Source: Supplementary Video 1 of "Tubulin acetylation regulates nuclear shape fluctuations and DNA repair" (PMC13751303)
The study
The authors damage DNA in cultured human cells with drugs or ionizing radiation and test whether cytoplasmic microtubules, and acetylation of their tubulin, have any bearing on the nucleus, on DNA double-strand breaks and on their repair.

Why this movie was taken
It is a basic example of the break-tracking assay. It shows a nucleus of a non-transformed human RPE-1 cell expressing 53BP1–RFP (grey), a repair protein that gathers in bright foci used as markers of double-strand breaks; weaker signal fills the rest of the nucleus. The cell had 2 µM cisplatin for 24 h before imaging, with no other treatment mentioned. Single panel, spinning-disk confocal; z-stacks were taken, but how they were projected for the movie is not stated. One image every 30 s for 10 min (21 frames). No clock is printed. The scale bar is unlabelled; it is probably 5 µm, as in the matching figure panel.

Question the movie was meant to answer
Do the 53BP1 foci change position within the nucleus over 10 min and, if so, in what manner?

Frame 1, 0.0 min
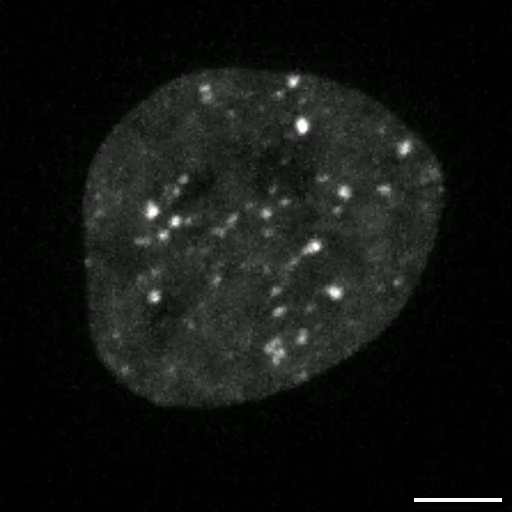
This is the interphase nucleus of an RPE-1 cell coping with cisplatin damage. Cisplatin crosslinks DNA, and double-strand breaks arise mostly when replication forks meet those crosslinks or when the crosslinks are cut out. In other work, ATM signalling at a break leads through γH2AX, MDC1 and the ubiquitin ligases RNF8 and RNF168 to modified nucleosomes that 53BP1 binds, where it restrains end resection and favours end joining. A focus therefore marks a domain of chromatin around a break, not the bare DNA ends.

After 24 h of drug, 53BP1 has already gathered at several dozen sites, while a dimmer pool fills the nucleoplasm. The darker patches are probably nucleoli, which largely exclude it. The foci range from compact, bright bodies to faint specks, perhaps reflecting different ages or amounts of damage. Some lie in a knot or a beaded row, which could be neighbouring breaks, one irregular repair domain, or foci overlapping in projection.

The nuclear edge is smooth, with no sign of fragmentation or mitosis. Cytoplasmic microtubules, unlabelled here, can push on the nucleus or pull it through LINC complexes. The test is whether foci jiggle locally, travel through chromatin, or simply ride with a moving nucleus; one frame cannot tell.

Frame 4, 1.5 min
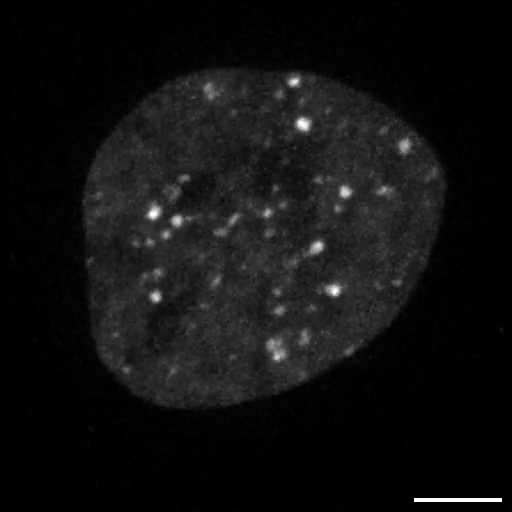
The chromatin domains around the breaks are jiggling in place rather than travelling. Most bright 53BP1 foci shift by only about 0.1 µm in 90 s, rarely more than 0.2 µm (if the bar is 5 µm), in differing directions, and keep their neighbours, while the nuclear outline barely moves. A common drift of the nucleus therefore cannot explain all of it, although part of so small a shift is measuring error. This fits damaged chromatin tethered within the polymer and stirred by thermal and ATP-dependent forces; whether microtubules contribute cannot be judged here.

Shape changes more than position. A short streak at the outer end of the beaded row resolves into two specks by 1 min, the paired focus near the nuclear edge dims slightly and shifts at most 0.2 µm but stays double, and the knot opens into two clearer lobes. Probably subdomains of 53BP1-marked chromatin are flexing or turning, though movement in depth could look the same. The speck appearing at the opposite edge could likewise have moved into view, so it is not evidence of a new break.

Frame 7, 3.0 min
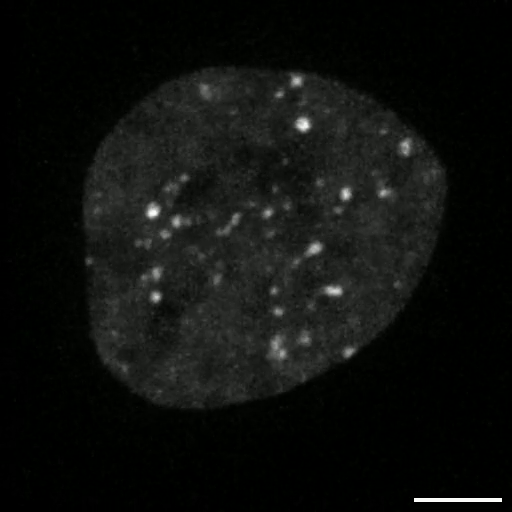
The break domains stay tethered, but two of them gain 53BP1. A focus at the nuclear rim, barely visible at 1.5 min, becomes several times stronger by 3 min, and a faint domain about 1.4 µm from a compact focus near another edge nearly doubles while that neighbour holds steady. Recruitment, or movement into the imaged depth, could do this.

The compact foci again move by only about 0.15 µm or less and keep their neighbours, and the nuclear outline holds still, so the nucleus is not carrying them along. The diffuse focus near the nuclear edge is an exception: its brightest part shifts roughly 0.2–0.3 µm, which could be 53BP1 signal redistributing as much as true travel.

Two short segments near the nuclear centre look joined by 2.5 min and remain a crooked rod at 3 min. In other work 53BP1 compartments can fuse like droplets and round up; this one has not, so the 53BP1 probably follows a flexible stretch of chromatin, or two domains now touch or overlap in projection. The streak at the outer end of the beaded row, split at 1.5 min, is nearly continuous again from 2 min, another bright focus lengthens into a bar, and the knot's lobes rearrange.

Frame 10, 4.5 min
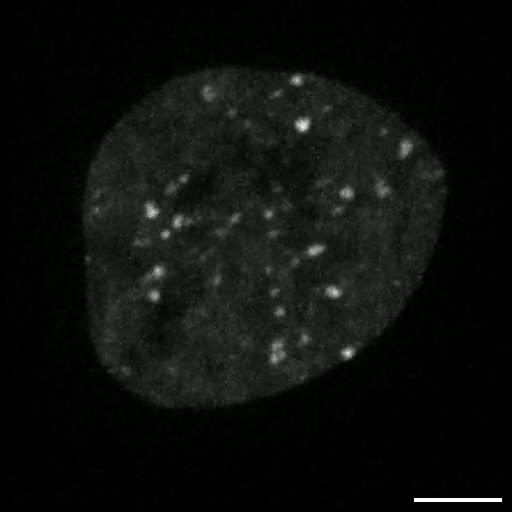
The break domains remain tethered, and the shape changes seen earlier are proving reversible. The crooked rod near the nuclear centre thins in its middle by 3.5 min and is two dim patches by 4.5 min, so its halves had probably only touched or overlapped, or were linked by flexible chromatin. Lasting droplet-like fusion is now less likely. The bar-shaped focus likewise shortens within 30 s and stays shorter, as expected if an elongated domain folds or turns end-on. The knot passes through a ring-like arrangement before settling into two stacked lobes, and the bright focus beside the beaded row becomes uneven, suggesting subdomains within it.

The rim focus keeps gaining 53BP1, to almost twice its 3 min level over the nucleoplasm, whereas the brightening domain beside the compact focus gains more slowly, so the two are not simply following a change in the whole nucleus.

Most compact 53BP1 foci still end within about 0.15 µm of where they began, inside an almost stationary nuclear outline. The diffuse focus near the nuclear edge again spreads and shifts up to about 0.25 µm, so looser domains may be less constrained, or their signal may be redistributing. None of the bright foci shows sustained directed travel.

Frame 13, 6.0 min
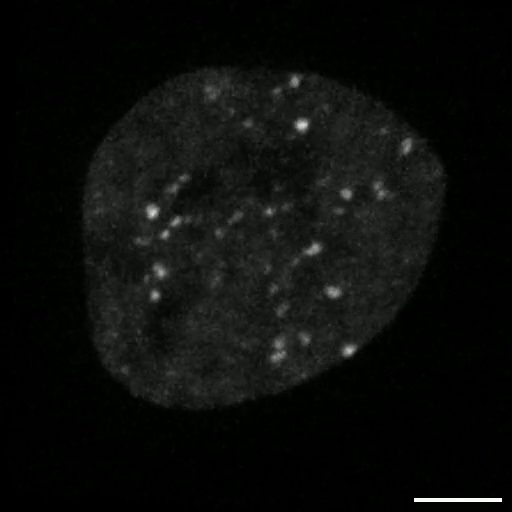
The chromatin carrying the breaks stays tethered, and the main change now is how 53BP1 is spread within and between domains. Most compact foci end within about 0.15 µm of where they started and keep their neighbours inside a nearly still nuclear outline, so six minutes in, the jiggling has not added up to travel.

A focus now emerges between the diffuse focus near the nuclear edge and a bright compact one about 3 µm further on. It was barely above the nucleoplasm at 4.5 min and is clear by 6 min, whether by recruitment or by entering the imaged depth.

The looser domains change form. The diffuse focus near the nuclear edge fades and spreads, and a small streak below the nuclear centre compacts by 5 min, then loosens and loses about a quarter of its peak over the nucleoplasm by 6 min. The whole nucleus, compact foci included, has dimmed by about a third since the start, as bleaching would do, so only loss beyond that is informative; unfolding, movement in depth or 53BP1 leaving could explain it. Fading alone does not show that a break has been repaired.

Another loose domain, inward from the opposite edge, resolves into two close specks, as if subdomains had swung apart. The two halves of the former crooked rod remain separate, which further weakens the case for fusion, and the knot keeps its two stacked lobes.

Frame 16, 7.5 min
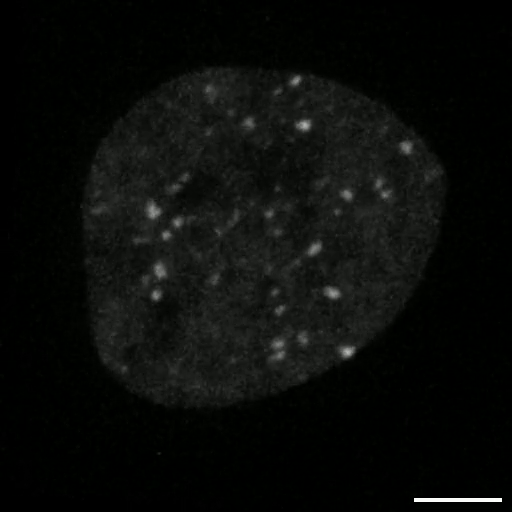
The damaged chromatin stays tethered, while the clearest change is a gain of 53BP1 at one site. The focus that emerged by 6 min, between the diffuse edge focus and its bright compact neighbour, more than doubles over the nucleoplasm without moving, so it is a lasting feature rather than a flicker. Progressive recruitment and slow entry into the imaged depth both remain possible.

Some loose domains tighten again. The streak below the nuclear centre is loose at 7 min and firmer at 7.5 min, and the diffuse focus near the nuclear edge partly recondenses, most clearly at 7 min. Their earlier loosening therefore probably reflected unfolding, movement in depth or exchange of 53BP1 rather than completed repair.

A faint 53BP1 strand seems to span the two halves of the former crooked rod from 7 min. It is much weaker than the join at 2.5–3 min, so it allows a flexible chromatin link but does not establish one.

The two specks inward from the opposite edge move apart, from about 0.5 to 0.7 µm, each shifting by about 0.2 µm. Most compact foci again move by about 0.15 µm or less within an almost still outline, so flexing still dominates over travel.

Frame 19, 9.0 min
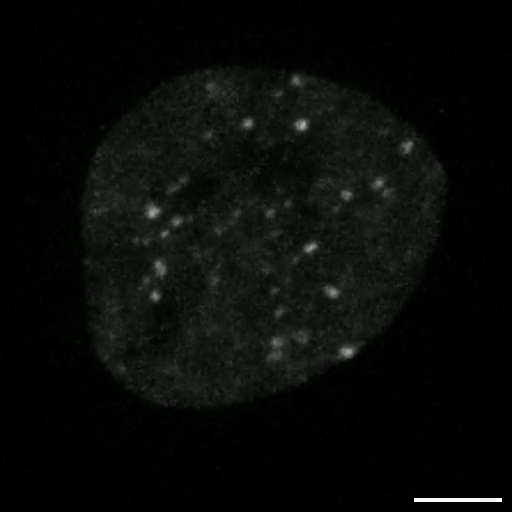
The break domains remain caged in their chromatin neighbourhoods, and the loose ones again change form more than place. Most compact 53BP1 foci end within about 0.15 µm of their 7.5 min positions inside a nearly still nuclear outline. The exception is the domain that brightened early beside a compact focus. It is stretched to about 0.85 µm for much of this interval, and at 9 min its brightest part lies some 0.3 µm further from that neighbour than before. A stretched domain whose 53BP1 shifts to one end would look like this, as would a real step of the chromatin.

The elongated bright focus shifts about 0.15 µm, and its trailing 53BP1 strand beads into a separate speck at 8–8.5 min, as it briefly did at 2.5 min, so the beading is reversible. The faint strand across the former crooked rod is visible at 8 min, and two patches remain by 9 min. The diffuse focus near the nuclear edge spreads again, a compact focus beside the two-lobed knot loosens after 8 min, and the streak at the outer end of the beaded row parts into two specks by 9 min.

The two specks near the opposite edge stay about 0.7–0.8 µm apart, so their earlier separation has not continued as directed travel, although one dims while the other brightens. Another faint focus, just detectable at 7.5 min, strengthens near the one that emerged earlier. Movement in depth or 53BP1 exchange could explain these changes, so they establish neither repair nor new breaks.

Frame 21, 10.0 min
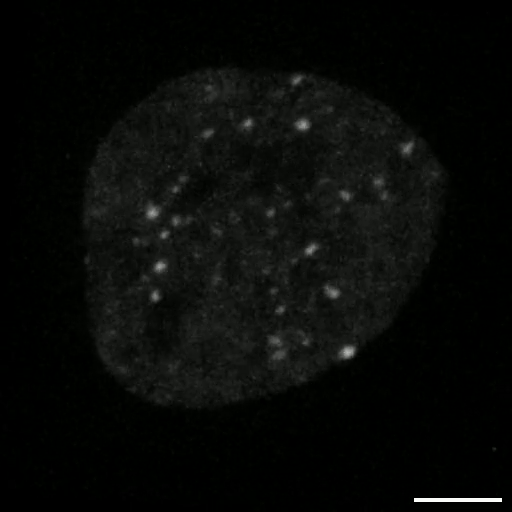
The break domains end the movie still confined to their chromatin neighbourhoods. Most compact 53BP1 foci again lie within about 0.15 µm of their positions a minute earlier. The nuclear outline, within its usual flicker of roughly 0.1 µm, gives no sign of a local push or pull.

Reshaping continues locally. The domain that had stretched beside a compact focus rounds up by 10 min, about 1.7 µm from that neighbour, so its 53BP1 has gathered at the far end of its range rather than sprung back. The knot's lobes slide past each other, the lower by 0.2–0.3 µm and the upper about half that the opposite way, which suggests a turning or flexing domain. The focus beside them opens into a faint arc with a speck. The streak at the outer end of the beaded row stays as two specks, while an elongated focus beyond its inner end rounds up. The late focus near the earlier newcomer keeps gaining 53BP1.

Over 10 min, then, the answer is constrained, mostly uncoordinated jiggling with reversible shape changes and no sustained directed travel. Without a microtubule perturbation, this movie cannot say what drives it, nor does it show completed repair.

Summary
53BP1 marks chromatin domains around breaks left by cisplatin, in which (from other work) it restrains end resection and favours end joining. At 0 min several dozen domains were already loaded in a smooth interphase nucleus. Over 10 min most compact domains jiggled in place while the nuclear outline hardly moved, as expected of damaged sites tethered in the chromatin polymer.

Looser domains changed form more than place. The crooked rod joined at 2.5–3 min, parted by 4.5 min, was perhaps bridged by a faint strand around 7–8 min and was two dim patches from 9 min. The domain inward from one edge split at 5 min, looked single at 5.5 min and stayed split from 6 min. Four domains gained 53BP1 signal over the nucleoplasm: one at the rim throughout, one beside a compact focus mainly before 4.5 min, one in the interior from about 4.5 min and a last one from 7.5 min. The nucleoplasm lost about half its signal and compact foci dimmed broadly in step, so bleaching probably explains most of the overall fading. Completed repair was not shown.

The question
Yes, the foci change position, mainly by small, confined, uncoordinated movements. The movie answers this clearly as description, but only partly as mechanism. Among 32 foci followed throughout, the median shift was about 0.1 µm in 90 s and 0.15 µm in 10 min (if the bar is 5 µm), with no shared direction. Part of the short-time value is measuring error. A few, mostly loose or splitting domains, ended 0.3–0.6 µm away. The mean square displacement at 10 min, about 0.05 µm², is below the roughly 0.3 µm² reported for 53BP1 foci in PARP-inhibited, BRCA1-deficient mouse cells, where microtubule drugs reduced it (PMC12174318). In the companion movie, foci of one control-siRNA nucleus moved more over 10 min (median 0.20 µm) than those of one nocodazole-treated nucleus (0.12 µm), but single nuclei cannot settle a role for microtubules. Unknown projection and changing shapes also leave movement in depth unresolved.

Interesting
1. Four foci strengthen while the nucleus dims overall. They could be new breaks, delayed 53BP1 recruitment or domains entering the imaged depth. I am confident they brighten, but not why. Full z-stacks with a second break marker, such as tagged MDC1, would help separate these.

2. One of them stays 1.3–1.45 µm from an almost stationary neighbour until 8.5 min, then lies 1.6–1.8 µm away, after stretching to about 0.85 µm and before rounding up at 10 min. This is a late step, not steady travel. The domain may be drawn along chromatin, or 53BP1 may concentrate at one end. Three-dimensional tracking with a chromatin label, with and without microtubule depolymerization or LINC disruption, would test this.

3. Loose domains stretch, split and sometimes rejoin without lasting fusion, while many compact ones hold their form. In other work compact 53BP1 foci stay put, whereas amorphous ones change shape and contain subcompartments (PMC12461648). This suggests flexible chromatin scaffolds rather than simple droplets, with moderate confidence because overlap in projection remains possible. Super-resolution imaging with labelled chromatin, and photobleaching recovery in both classes, could test it.

